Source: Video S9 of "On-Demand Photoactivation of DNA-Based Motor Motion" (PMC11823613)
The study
The authors build cell-free motors, 5 µm silica beads coated with DNA "legs" that can bind RNA "fuel" on a gold-coated glass chip in the presence of the enzyme RNase H, which cuts RNA paired with DNA. They test whether patterned 375 nm UV light can be used to control the beads.

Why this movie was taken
It belongs to the experiments in which the fuel is covered by photocleavable blocking strands and beads are tethered to the chip by photocleavable DNA stalling strands. A square was drawn with UV at a position chosen from the bead's location in brightfield. Left, brightfield (bead); centre, Cy3 on the RNA fuel (red); right, merge. Cy3 is quenched while the blocking strand is bound, brightens where that strand is released, and is lost where the fuel is cut; it also photobleaches during imaging. Frames are 10 s apart for 30 min; the printed clock is min:s. The scale bar is probably 5 µm, as in the related figure; the movie caption gives no value.

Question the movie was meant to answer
How do the bead's position and the Cy3 signal behave over time relative to the UV-patterned square?

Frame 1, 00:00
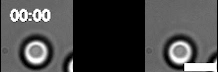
The system is a cell-free burnt-bridge motor: a 5 µm silica bead carrying many DNA legs above a gold-coated chip covered in RNA fuel. Normally the legs pair with fuel, RNase H cuts the RNA of each DNA–RNA duplex, and the freed legs bind uncut RNA nearby. Because the spent track can no longer hold the bead, it is biased to roll onto fresh fuel, with no cell or ATP involved. Here two light-sensitive locks stop that cycle: blocking strands cover the fuel, and stalling strands tether the bead to the chip. Light at 375 nm should cleave both, so a UV square tests whether fuel can be exposed, and a bead released, only where light falls.

At this moment the motor appears to be in its locked state. The Cy3 panel shows no detectable signal, as expected if blocking strands still quench the dye on the fuel, and no square is yet visible. Darkness alone cannot prove intact blocking, since display scaling or a channel not yet acquired would look the same. The bead sits as a sharp, round ring image, with a second bead partly in view beside it; one frame cannot show whether either is tethered. Later bead displacement, and where Cy3 brightens or is lost, will test this.

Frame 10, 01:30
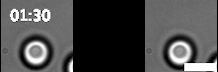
The bead is held to the chip and the motor is not running. Over these 90 s its centre wanders by only a few hundredths of a micrometre, and the neighbouring bead also stays put. Free Brownian motion could carry a 5 µm silica bead a few micrometres in this time. In a companion movie of blocked fuel before stalling strands were added to the design, mobile beads do wander by 1–2 µm in 90 s, but about half of the tracked beads barely move. Stillness therefore shows attachment without showing what makes it.

The attachment is probably the intact DNA stalling strands, but non-specific sticking, or legs bound to a little exposed fuel that is not being cut, would look the same. Cy3 remains undetectable with no square, so there is no sign yet that blocking strands have been released. This gives a stationary baseline; only movement after UV would show that the hold is photocleavable.

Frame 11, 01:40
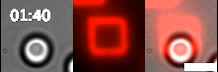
UV has now exposed fuel under the bead, which should let its legs start pairing with RNA. Cy3 appears as a square outline about 6 µm across with a border roughly 1.2 µm wide, as expected where blocking strands have been cleaved and leave, unquenching the dye. Part of another bright patch lies nearby.

The square's interior is much dimmer than its border. The signal falls away on both sides of the border, and the dim interior can be explained by glow from the four sides, so UV was probably drawn as an outline and the fuel inside left mostly blocked. The faint Cy3 outside also fades with distance and is almost absent far from both patterns. It is probably spread light or slight stray UV, so it does not show that fuel was exposed everywhere. The earlier dark panels fit quenched fuel, although they cannot prove that the channel was being recorded.

The bead's centre began on the line where the border now lies and has shifted about 0.35 µm toward the square's interior while a surface speck stayed put. That is far more than it moved in the previous 90 s and fits stalling strands being cleaved, but one small step cannot distinguish rolling from Brownian motion on a loosened tether.

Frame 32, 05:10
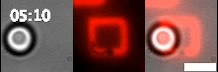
The bead is now working as a burnt-bridge motor, burning the fuel that UV exposed. From 01:40 to about 03:00 it makes a small loop, about 0.8 µm across, while a dark notch opens in the border beneath it. Its steps are already near 2 µm/min, so it is probably rolling and cutting at once, with no preferred direction until one side is spent. It then travels along that border at nearly 2 µm/min, turns at the corner between about 04:00 and 04:30, and starts along the adjoining side.

Cy3 is lost in a narrow trail along this path and stays lost after the bead has passed: over the lap as tracked so far, most of the drop comes within half a minute of its passage. Bead shadowing would recover, and bleaching would dim the whole border, so RNase H cutting of leg-bound fuel is the best explanation. The turn suggests steering: blocked fuel outside and spent fuel behind probably leave the unburnt border as the best grip. One corner could still be chance.

The neighbouring bead also leaves after UV, though outside this square, so release may not be strictly confined to it; stray light or another patch could explain that.

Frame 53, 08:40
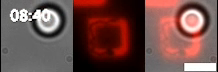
The bead is still running as a burnt-bridge motor, and the exposed-fuel border is guiding it. It finishes climbing the first side, turns the next corner between about 06:20 and 07:00, and runs along the following side almost to the third corner by 08:40, averaging nearly 2 µm/min with no reversal. A second turn in the same rotational sense makes chance less likely, and steady flow would not turn with the square. Probably, legs reaching the blocked surface outside find no grip, and spent fuel behind cannot pull the bead back.

Cy3 is lost as a thin, wavy trail behind the bead, which weaves by a few tenths of a micrometre within the border. Fuel survives beside the trail, so the legs' contact patch is probably narrower than the border and RNase H burns only what they touch. The unvisited border and the nearby patch also dim, so photobleaching is adding a general loss; the sharp local trail remains the evidence for cutting.

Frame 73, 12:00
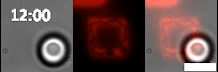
The motor has turned a third corner in the same rotational sense and burned its way along another side, so the exposed-fuel border is still steering it. The bead rounds the corner by about 09:10 and runs along that side at roughly 2 µm/min until about 10:50. Three turns matching the UV pattern make a chance path or steady flow very unlikely.

At the fourth corner net progress stops, but the bead does not. From about 11:00 to 12:00 it makes a closed loop about 0.7 µm across, with its steps still near 2 µm/min, much like the loop it made at its start. A snag would have slowed it. The wider pool of exposed fuel at a corner probably lets the legs find fresh RNA on several sides before one direction wins.

Cy3 on this side gives way to the same wavy trail. The bright corner block loses about a third of its signal from 10:40 to 11:40, against well under a tenth in the nearby patch and in the uncut strip by the starting notch, which supports local RNase H cutting over bleaching. Only this short stretch separates the bead from the notch it burned at its start, where little fuel should remain.

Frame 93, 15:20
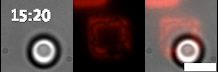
The motor has almost closed its lap, and it now doubles back over a stretch where fuel is running low. The bead leaves the fourth corner at about 12:10, a fourth turn in the same sense, and advances about 2 µm by 13:30, to within roughly half a micrometre of the notch it first burned. It then makes a U-turn and runs about 1.8 µm back, reaching the corner again by 14:30, and turns forward once more, covering about 1.3 µm by 15:20. Its steps stay near 2 µm/min throughout, so the motor is still running and only its net direction is lost.

The bright corner remnant goes in two stages that match these passes. It falls by about half as the bead moves out over it, from 12:20 to 13:20, and the rest fades to background by about 14:30 as the bead comes back, joining the notch into one dark gap. Uncut strips elsewhere fade far less, so this is RNase H cutting more than bleaching. Probably the spent notch ahead offered little grip and the leftover fuel behind offered more, so the bead turned toward it.

The bead stays on the track rather than drifting away, so probably some leg–fuel duplexes always hold it. The border beyond the notch keeps some Cy3, but the bead has not reached it.

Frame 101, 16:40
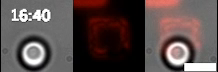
The motor escapes the depleted gap and closes its lap by moving onto fuel that the first pass left at the border's outer margin. The bead first backs up about 0.4 µm toward the fourth corner and shifts about 0.4 µm outward by 15:30. It then reverses and moves forward about 2 µm by 16:40, most of it after 16:00 at nearly 2 µm/min, its first-lap speed. Much of this run lies several tenths of a micrometre outside its earlier track. The small, same-direction steps suggest held, biased motion, since a freely diffusing bead would make larger, irregular jumps.

Fresh cutting accompanies it. The faint outer strip of Cy3 under this new path loses about half its signal from 15:50 to 16:40, while a faint outer strip far from the bead loses only about a tenth. Bleaching would dim both alike, so RNase H is probably cutting RNA that the legs now reach on the outer side. Exposed fuel beside a burned trail is therefore still usable.

The bead now lies past the starting notch, beside Cy3 that survived the first pass, so a second lap on leftovers is possible.

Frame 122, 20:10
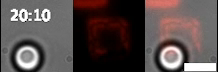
The motor's second lap has stalled. The bead first continues about 0.9 µm along its starting side by 17:10, still at nearly 2 µm/min, wavers for 10 s, then shifts about 0.6 µm outward in a single frame interval to reach the square's outer edge at 17:30. From then until 20:10 its centre holds to within about 0.1 µm, roughly 1 µm short of the first corner.

The stop is abrupt, from full speed to stillness, and nearly as tight as the pre-UV hold, so the bead is probably attached at several points rather than searching for fuel. Its legs may have followed a leftover outer strip to where UV was weaker and little exposed fuel lay ahead. Non-specific sticking, or attachment through intact stalling strands, would look the same.

The faint outer Cy3 strip near the bead loses about a third of its signal from 16:40 to 17:20, while a similar strip on the adjoining side does not change, so the second pass was still cutting fuel up to the stop. Afterwards the two strips fade roughly together. Much of the border on the other sides keeps Cy3, so the stall does not mean all the exposed fuel is used up.

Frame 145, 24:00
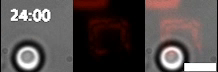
The motor stays stalled at the square's outer edge, about 1 µm short of the first corner. The bead's centre shifts by only about 0.1 µm in nearly four minutes, with no steady advance; at its first-lap speed it would have covered more than a whole side.

The cause is not visible. Active RNase H should cut leg–fuel duplexes and let the bead step on or drift off, so the hold may be something the enzyme cannot cut: DNA stalling strands still intact where UV was weak, or non-specific sticking. Weak binding of many legs to spent track is another candidate, as is slow clearing of many bonds under the bead; both are proposed for stalls in a protein-based burnt-bridge motor (PMC10891099). Reduced RNase H activity is also possible. In a companion movie with UV over most of the field, several beads also ran and then stopped for more than ten minutes well inside the exposed area, so such an arrest does not require an unexposed edge.

The remaining Cy3 dims on all sides, including those far from the bead, and no faster beside it, so this is mostly photobleaching. The bead is no longer cutting fuel at a detectable rate.

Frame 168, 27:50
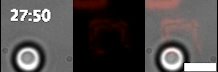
The motor remains stalled, now for more than ten minutes since 17:30. The bead's centre stays within about 0.15 µm of its 24:00 position, with no search or restart. The longer it lasts, the less this looks like the brief loops and U-turns made earlier while the motor was running, but it does not separate intact stalling strands, non-specific sticking, many weak bonds to spent track or loss of enzyme activity.

The chip still keeps a record of the run. The wavy trail burned on the far sides stays narrow more than fifteen minutes after the bead passed, and the border has not spread outward. Surviving fuel strands are therefore probably fixed to the gold and do not slide in to refill the cut track, and there is no sign that blocking strands keep leaving after the UV pulse.

Border Cy3 fades further, including on sides the bead left long ago, and the nearby patch dims too, so photobleaching is still the main loss. Bleached fuel may remain cuttable, so Cy3 is now a poor measure of how much fuel is left.

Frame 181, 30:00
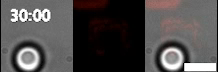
The motor ends the movie still stalled, with the bead's centre holding to within about 0.1 µm since 27:50, so the arrest has now lasted more than twelve minutes. Nothing new separates its possible causes. The border's Cy3 fades a little further and its trail becomes hard to resolve. With the bead still, this is most simply photobleaching of dye on fuel that may remain uncut, not new cutting.

Over the whole run, the bead stayed put until UV exposed the fuel, then followed the square's border once around, burning a narrow Cy3 trail through four same-sense turns. It looped at its start and at the fourth corner, doubled back short of its own spent notch, then crossed on leftover outer fuel, went a short way into a second lap and stopped abruptly. This supports UV starting the motor and the exposed fuel steering it. It is one bead with no unpatterned comparison in the same movie, and the release of the neighbouring bead leaves open how tightly UV confines the unlocking.

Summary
The motor is a cell-free burnt-bridge system: DNA legs on a silica bead pair with RNA fuel on the chip, RNase H cuts the paired RNA, and the bead is biased toward uncut fuel. Here, photocleavable strands block the fuel and tether the bead.

From 00:00 to 01:30 the bead stays still, as expected if it is tethered. By 01:40 UV has unquenched Cy3 in a square outline about 6 µm wide, exposing fuel beneath the bead. The bead makes a small loop until about 03:00, then follows the border at nearly 2 µm/min. It turns in the same sense at about 04:00–04:30, 06:20–07:00, 09:00 and, after a second loop at the fourth corner, 12:10, leaving a narrow Cy3-depleted trail that fits RNase H cutting. At 13:30, just short of its starting notch, it makes a U-turn, runs back to the corner by 14:30 and burns the remnant there. It then crosses the gap on the outer side of the border by 16:40, with fresh Cy3 loss beneath it. It stops abruptly at the square's outer edge at 17:30 and stays there to 30:00, while remaining Cy3 fades mainly by photobleaching.

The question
The movie answers clearly for this bead's position. The bead is stationary before UV (00:00–01:30), starts on the square's border, follows it for one lap with loops and one U-turn (05:10, 08:40, 12:00, 15:20), enters a short second lap and stalls near the edge (20:10, 30:00).

The Cy3 answer is partial. Signal appears mainly in the border, with a dim interior that is probably mostly unexposed (01:40), and is lost along the bead's path within about half a minute of its passage, supporting local cutting. Black early Cy3 panels fit quenching but cannot prove it alone, and bleaching obscures fuel loss late in the run. UV control is supported, and in a companion movie another bead follows a UV-drawn circle once around. These few beads cannot establish how reliable or strictly confined the control is.

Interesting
1. The burned trail is narrower than the border and weaves by a few tenths of a micrometre. The contact patch is probably small, with steering from the border's edges (moderate confidence). Varying border width and leg density, while tracking the bead against its trail, would test this.

2. The motor does not slow where its net progress stops: it loops at corners, doubles back and re-enters a used side, all near 2 µm/min, and Cy3 falls locally on each pass. Leftover fuel beside a trail is probably enough to run on and may decide when it turns (moderate confidence). Repeated passes over borders of set width, or gaps of set length, would test this.

3. The final arrest begins within one frame interval from full speed and lasts more than twelve minutes although Cy3 remains elsewhere. Intact stalling strands, non-specific sticking, many weak bonds to spent track or enzyme loss could each hold the bead (low confidence about which). In a companion movie with UV over most of the field, several beads also stop this long well inside it, so weak UV at the edge is not required. A second UV pulse under the bead, fresh RNase H, and beads without stalling strands would separate these.

